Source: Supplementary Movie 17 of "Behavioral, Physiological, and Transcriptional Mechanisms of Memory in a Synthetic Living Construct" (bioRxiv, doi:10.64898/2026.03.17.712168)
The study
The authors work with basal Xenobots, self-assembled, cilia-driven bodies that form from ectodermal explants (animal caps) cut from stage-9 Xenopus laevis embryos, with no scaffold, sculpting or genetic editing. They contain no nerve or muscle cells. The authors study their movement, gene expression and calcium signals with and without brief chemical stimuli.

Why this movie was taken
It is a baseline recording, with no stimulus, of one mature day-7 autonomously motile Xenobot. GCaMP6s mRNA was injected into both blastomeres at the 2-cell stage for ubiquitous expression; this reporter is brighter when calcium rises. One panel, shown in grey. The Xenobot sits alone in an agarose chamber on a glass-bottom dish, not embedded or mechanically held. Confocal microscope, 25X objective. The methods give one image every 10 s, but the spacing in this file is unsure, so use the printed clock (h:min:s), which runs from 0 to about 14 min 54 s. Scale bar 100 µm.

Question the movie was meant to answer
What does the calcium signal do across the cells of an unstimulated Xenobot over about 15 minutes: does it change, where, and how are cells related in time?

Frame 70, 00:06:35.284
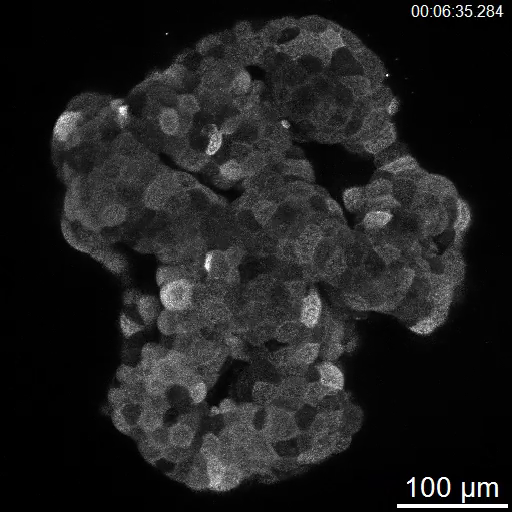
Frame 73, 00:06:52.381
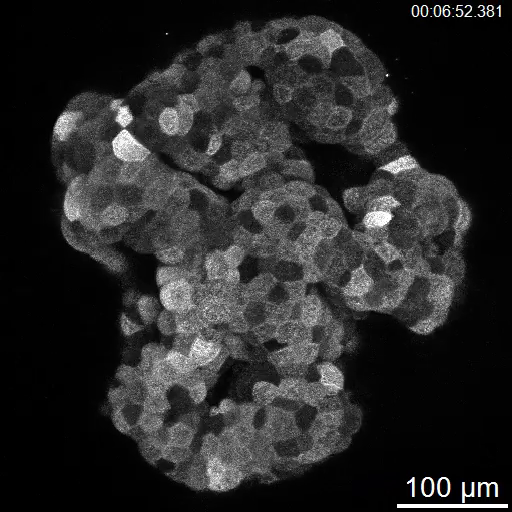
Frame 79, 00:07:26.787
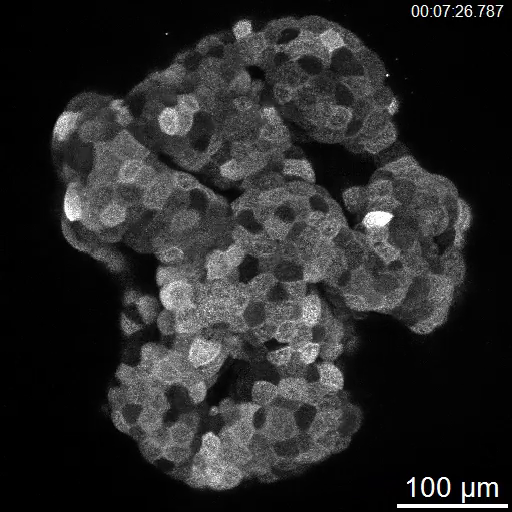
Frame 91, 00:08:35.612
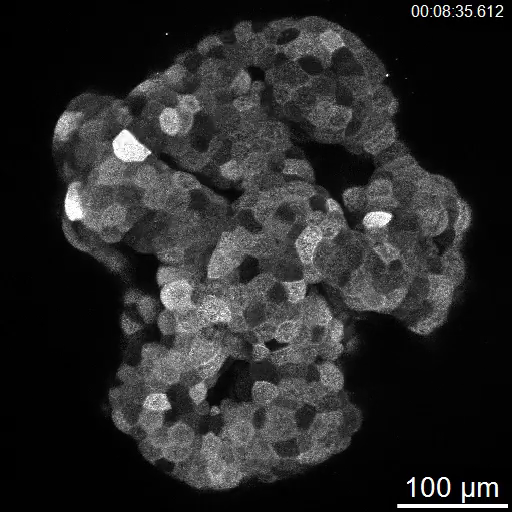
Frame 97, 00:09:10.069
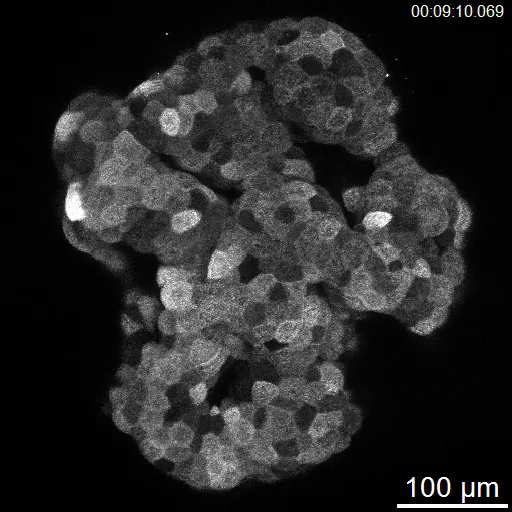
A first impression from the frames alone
A dispersed set of cells stays out of the shared calcium rise. Seen: individual dark polygons keep their places throughout the plateau and stand out sharply because their neighbours brighten; the notes measured only 10–20% gain in many of them. Low reporter alone should still give a proportional rise. Known: frog epidermis has intercalated, spaced cell types (multiciliated cells, ionocytes, small secretory cells). Inference: a functional calcium map may reveal a cell type lacking the receptor, the gap-junction coupling or the entry channel. Haze from adjacent bright tissue may even account for their small gain.

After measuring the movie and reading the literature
Some Xenobot cells skip a shared calcium rise
When calcium rose across one resting Xenobot and stayed high for about six minutes, 32 of 162 measured cells stayed dark and nearly flat, but only one of those 32 showed, by a clean flash of its own, that its calcium reporter worked.

What cannot be tested comes first: the movie has no ionomycin step, no calcium-insensitive second colour, no markers and no coupling test, and it shows one plateau in one Xenobot.

Between about 6:20 and 6:50 on the clock, calcium signal rises across all lobes, about 1.6-fold in a typical cell, and stays up for some six minutes. The dark polygons that the first reader saw are there. Of 162 measured cells, 45 were dark against their neighbours and 32 of those rose less than 1.3-fold. The rises form two groups, and membership holds from early to late plateau (rho 0.89). Lobes started in different images, so this is not one camera or laser step.

Haze accounts for most of the dark cells' small gain: it is highest at the rim and about 4 grey levels in the core, against -0.6 to +3.1 in enclosed gaps. Their own rise is near zero. Dimness alone does not decide who rises: of 43 cells equally dim at baseline, 21 stayed low and 22 rose. But a cell without reporter over a static glow could look the same, and the low cells are also quiet otherwise: 14% ever flash, against 73% of equally dim risers. That counts against a working reporter in most of them.

Direct proof of a working reporter exists for 1 of the 32. Cell 132 brightened evenly from 40 to 76 grey levels for one image within the plateau, while the gap beside it gained about 5. A second cell, just outside the dark cut, flashed 3.8-fold at 1:26 and then rose only 1.25-fold while its surroundings went from 36 to 54. So in two cells a visible reporter and a weak plateau response coexist. For the other 31, lack of usable reporter stays open, and at least one is a cavity edge.

A cell type without receptor, channel or coupling is not established. The spacing test weakens when the selection bias is removed, and cell size does not differ. Under embryo extract the rises form a single broad group (BIC 98.8 v 107.0), most dark cells rise, and 8 of 40 respond weakly.

The preprint passages and calcium figures opened do not report such cells, and its analysis keeps the most active pixels. The nearest paper opened proposes type-specific dynamics in related organoids but does not show stay-out cells in the passages read. Decisive next: ionomycin at the end, a red reference reporter, and marker staining.

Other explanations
1) Little or no reporter over a static glow (autofluorescence, yolk, deep light). For: dark cells are at 0.66 of ring at baseline; enclosed gaps already read about 19-23 against 30; 31 of 32 show no clean own flash; 14% v 73% ever flash at matched brightness. Against: 22 of 43 equally dim cells rise; with pedestal 20 the expected gain is 12.8 v 3.6 observed, 88% of cells short. At pedestal 24 this is 8.9 and 72%, so it is not excluded cell by cell. About 0.5 as main cause for most of the 32.
2) Specific intercalated type. For: 6% of the 32 have another within 24 px v 34% by relabelling, p=0.007. Against: choosing by contrast with neighbours disfavours adjacency; using rise alone p=0.03, 0.08 and 0.14 at cuts 1.2, 1.25, 1.3; median distance never significant. Area equal (164 v 171 square microns). No separate group in Movie 19. About 0.25.
3) Uncoupled or refractory cells of any type: untested, about 0.2 (overlaps 2).
4) Gain, focus or display step: about 0.05; lobes start at different times and equally bright cells split.
5) Holes: true of a few cavities, e.g. 'cell' 135, so the 32 include at least one false cell.

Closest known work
Nearest: PMC11996219 (opened, passages): GCaMP6s in day-7 Xenopus epidermal organoids; global rise after puncture; suggests regularly spaced cell types 'may have individual calcium dynamics', left for future work. Differs: multiciliated cells removed by Notch ICD, injury-evoked, global signal regressed out; no non-joiners in passages read. Left as new: cells that stay flat during a spontaneous sustained rise, in 1 Xenobot, two of them with a reporter seen to work.
PMC11942550 (opened, passages): GCaMP6s bursts in stage 21-22 Xenopus epidermis, mostly in multiciliated cells, some in other intercalating types. Differs: brief bursts, no shared plateau.
PMC12274442 (opened, passages): transients in emerging intercalating cells; names four mature skin types. Differs: younger, apical emergence.
PMC10918254 (opened, passages): wound calcium wave in gastrula epithelium. Differs: wound, early stage.
PMC3581098, PMC1559610 (not opened, search results): airway cultures, ciliated-cell calcium and coupling.

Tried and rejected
Specks outside tissue as gain control: one to five pixels, and they change separately; my first speck box included tissue. Regular spacing: weak once selection by contrast is removed. Flashes in cells 28 and 135: a neighbour and a cavity edge. Flashing low cells 53, 90, 116, 121, 124 and 139 are not counted as clean cases: bright at baseline, or fluctuating through the plateau. Movie 19 as replicate: no separate group. Correction to my first draft: cell 8 is not one of the 32; it falls just outside the dark cut. I had also called cell 132's flash doubtful; the gap control supports it.

